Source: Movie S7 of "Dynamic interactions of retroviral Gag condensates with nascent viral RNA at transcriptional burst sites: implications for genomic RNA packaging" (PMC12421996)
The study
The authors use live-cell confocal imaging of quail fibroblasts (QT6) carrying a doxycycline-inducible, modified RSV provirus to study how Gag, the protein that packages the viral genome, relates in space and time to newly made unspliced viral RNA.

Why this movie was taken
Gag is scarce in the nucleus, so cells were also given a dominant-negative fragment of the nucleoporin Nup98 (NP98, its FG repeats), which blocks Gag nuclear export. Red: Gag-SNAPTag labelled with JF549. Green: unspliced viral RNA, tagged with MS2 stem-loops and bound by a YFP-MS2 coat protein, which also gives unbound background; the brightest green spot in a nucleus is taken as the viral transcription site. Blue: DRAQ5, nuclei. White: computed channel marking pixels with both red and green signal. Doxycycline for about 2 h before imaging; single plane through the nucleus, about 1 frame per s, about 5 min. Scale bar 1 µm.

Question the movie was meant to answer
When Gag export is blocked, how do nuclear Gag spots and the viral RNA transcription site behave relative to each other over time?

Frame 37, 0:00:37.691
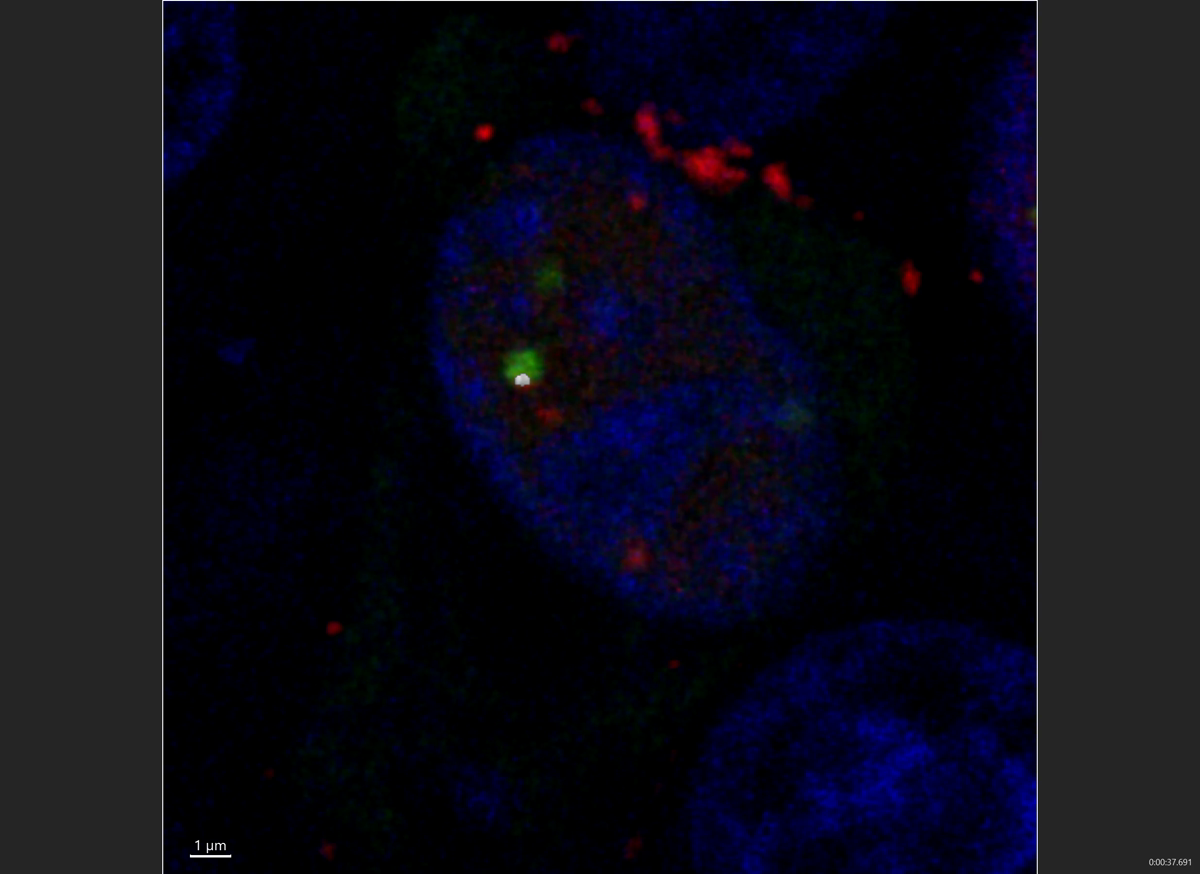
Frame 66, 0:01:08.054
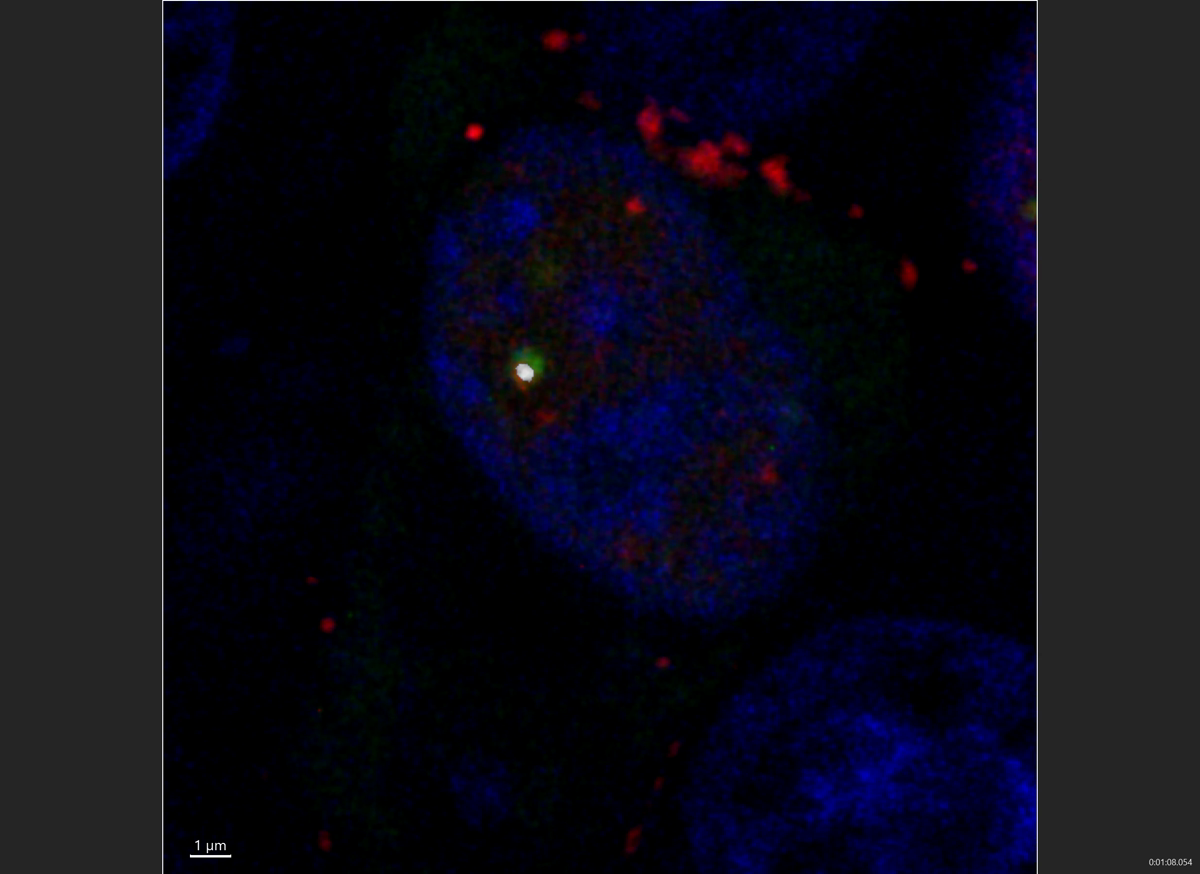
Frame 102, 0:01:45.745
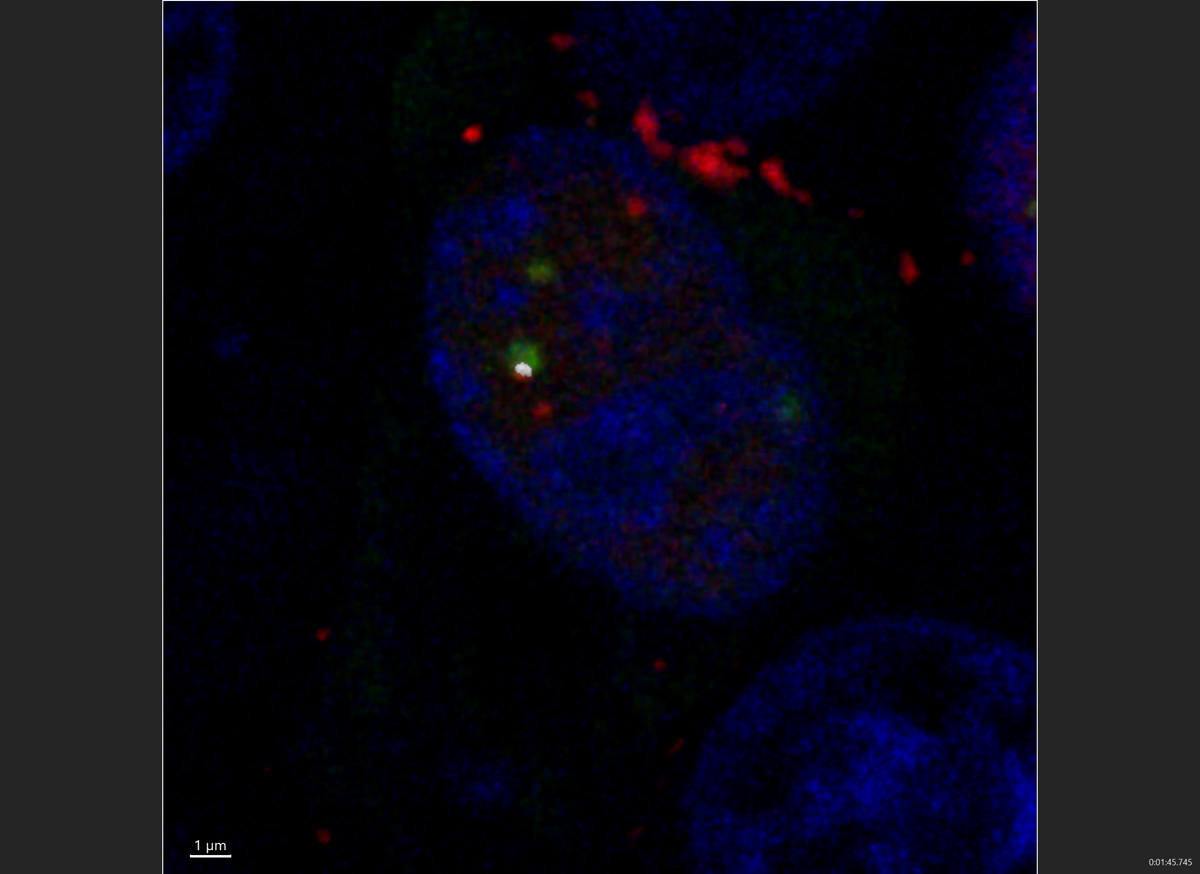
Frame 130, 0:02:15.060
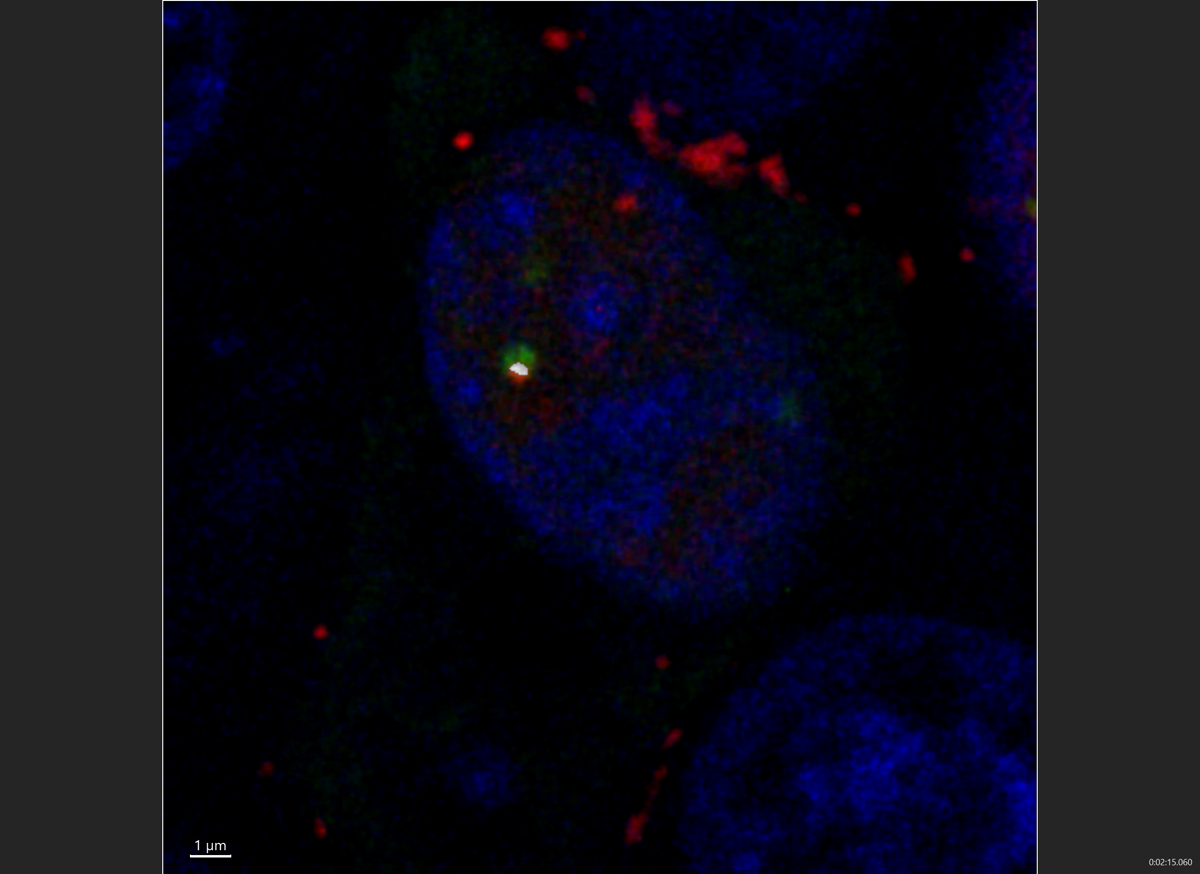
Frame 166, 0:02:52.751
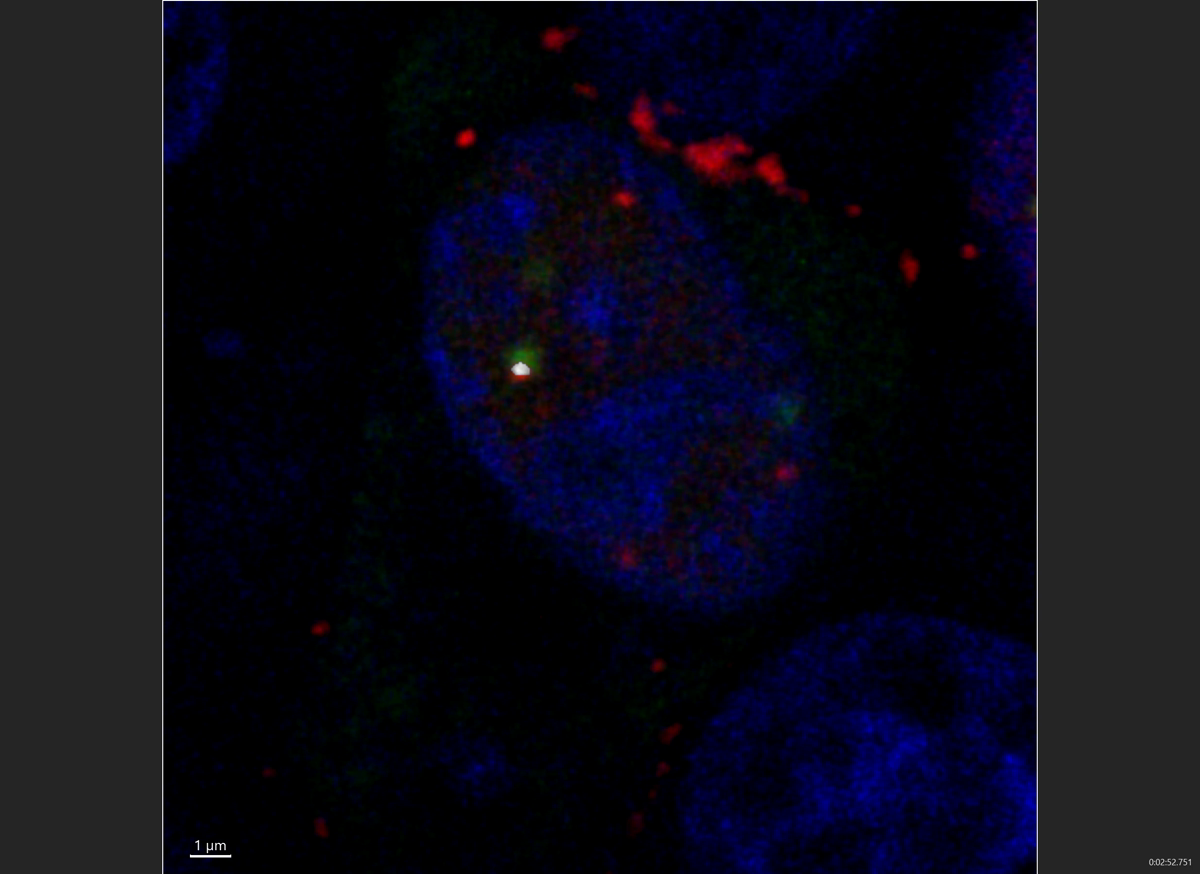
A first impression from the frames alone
One compact Gag cluster stays at one rim of the viral transcription site for over 4.5 minutes, rocking in and out. Gag overlaps the RNA in nearly every frame from about 0:22. It stays within an arc of about 80° of the rim, and centre separation varies from about 0.15-0.2 to 0.5-0.6 µm. During lapses Gag remains a compact body just outside a visible RNA focus (frames 172, 220, 286) and then returns to the same edge. Freely diffusing molecules should not stay this long. Even coating of nascent RNA should not be this one-sided. Inference: a neighbouring Gag condensate or nuclear body is tethered by RNA or shared chromatin and samples the RNA cloud, so Gag does not fill it. A single plane cannot exclude axial offsets.

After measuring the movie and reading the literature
Viral protein spot stays beside RNA spot
In one cell, a compact spot of retroviral Gag protein stays on one side of the presumed viral RNA-making site for over four minutes, yet the two do not measurably move together; in a second cell they partly do, but so does another Gag spot not touching that RNA, so staying close does not by itself show a tether.

Limits first: this is one Gag-RNA pair in one cell, in a single plane, and tests that could establish cause (RNA-binding mutant, transcription shut-off, 3D tracking) cannot be run on these files. One test I could add came out partly against my first reading.

The observation is real. From frame 22 a compact Gag body sits beside the RNA focus to the end: localised in 257 of 265 frames, on the image-lower side (95% within about 76°), median separation 0.32 µm, range 0.11-0.60. In lapses it stays a distinct body just outside the green. Misregistration is too small: at most about 3 px against a 12 px offset.

The interpretation, that long one-sided residence means a tether, is only partly supported. In S7 a second Gag focus about 1.2 µm away with no visible RNA is at least as still relative to the nucleus, although other Gag foci wander more. Gag and RNA do not measurably move together: correlation 0.05, 95% -0.10 to 0.17, and relative motion equals the sum of the separate motions. The same tracker recovers a rigid synthetic pair, and elastic links with slack up to about 0.09 µm should also have shown; slacker ones might not. Two independently jiggling neighbours 0.3 µm apart would give the observed arc.

Movie S8 (NP214) was the check. One Gag there also keeps one side, but it does partly co-move with its RNA (0.45/0.31 at 20 s). So lack of co-motion holds in 1 of 2 cells tested. Yet in S8 a Gag spot 1.3 µm from the RNA co-moves about as much (0.56/0.22), while most spots 2 µm or more away do not. That pattern fits shared local surroundings better than a link at the contact. Movie S2, without a nucleoporin fragment, has a Gag that changes side; induction time differs.

I favour neighbouring bodies held by local nuclear structure (about 0.5) over loose attachment (about 0.35). The structure itself is inferred, not seen.

The paper already plots this distance (Fig 6B), states that centres stayed mostly above 0.25 µm, describes edge overlap and calls Gag 'tethered with restricted movement'. Side preference, co-motion and the RNA-free Gag comparison were not found in the parts read; the full supplement text has none either. Earlier work reports Gag and RNA moving as one complex, unlike this pair. The finding is largely in the source; what is added is a modest caution that minutes of overlap do not by themselves show a tether.

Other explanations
1) Loose attachment to RNA, Mediator or shared chromatin, perhaps with large slack: about 0.35. For: Gag never leaves in 265 frames; partial co-motion in S8; the paper reports brighter Gag near bursts and preference for viral over non-viral RNA. The shared-chromatin version shades into the best explanation. Against: no co-motion in S7; equally still Gag without RNA in S7; a non-touching Gag co-moves as much in S8. 2) NP98/NP214 restrict Gag (authors' explanation): compatible with either reading. For: S2 without fragment is less one-sided. Against/limit: about 22 h versus about 2 h induction and a smaller focus, one cell. 3) Axial offset: contributes to lapses, extent unknown; distance correlates with lower Gag brightness (rho -0.77), but overlay imputation inflates this. Axial motion also adds unshared scatter that could dilute co-motion. 4) Fixed channel shift: about 0.02. 5) Tracking/overlay artefact for the side itself: about 0.03; raw crops show it, and my distance trace resembles Fig 6B.

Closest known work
PMC12421996 (opened): same movie; persistent centre offset, edge overlap and 'tethered' Gag already reported. Left as new: the constant side, the co-motion test and the RNA-free Gag comparison. PMC7157774 (opened, passages), nearest outside paper: RSV Gag and viral RNA travel as one complex over seconds in the nucleus; in S7 they do not move together. PMC7696413 (opened, passages): HIV-1 Gag with unspliced RNA at transcription sites; nothing on rim residence in the passages returned. PMC11769450 (abstract only): in vitro RSV Gag-RNA co-condensates. PMC12393356, PMC13689515 (abstracts only): cellular condensates and bursting, general analogues.

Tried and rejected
Channel shift. Nuclear drift/rotation: corrected from DRAQ5; three of four quadrants shift similarly, the fourth registered poorly. Duplicate frames (none). Overlay masking hiding rigid co-motion (tied synthetic pair recovered). Search-window confinement (random places, larger window). My first version's wider claim that export-blocked Gag is uncoupled from the burst: rejected after S8 showed partial co-motion. The stronger first S8 correlation (0.41/0.72 at 20 s) used green-subtracted red, which couples the two tracks; plain red gave 0.45/0.31. S7 RNA versus the second green focus: weak correlation, 0.25/0.15 at lag 20. Brightness-distance correlation set aside as partly imposed. Checks failed and were redone.

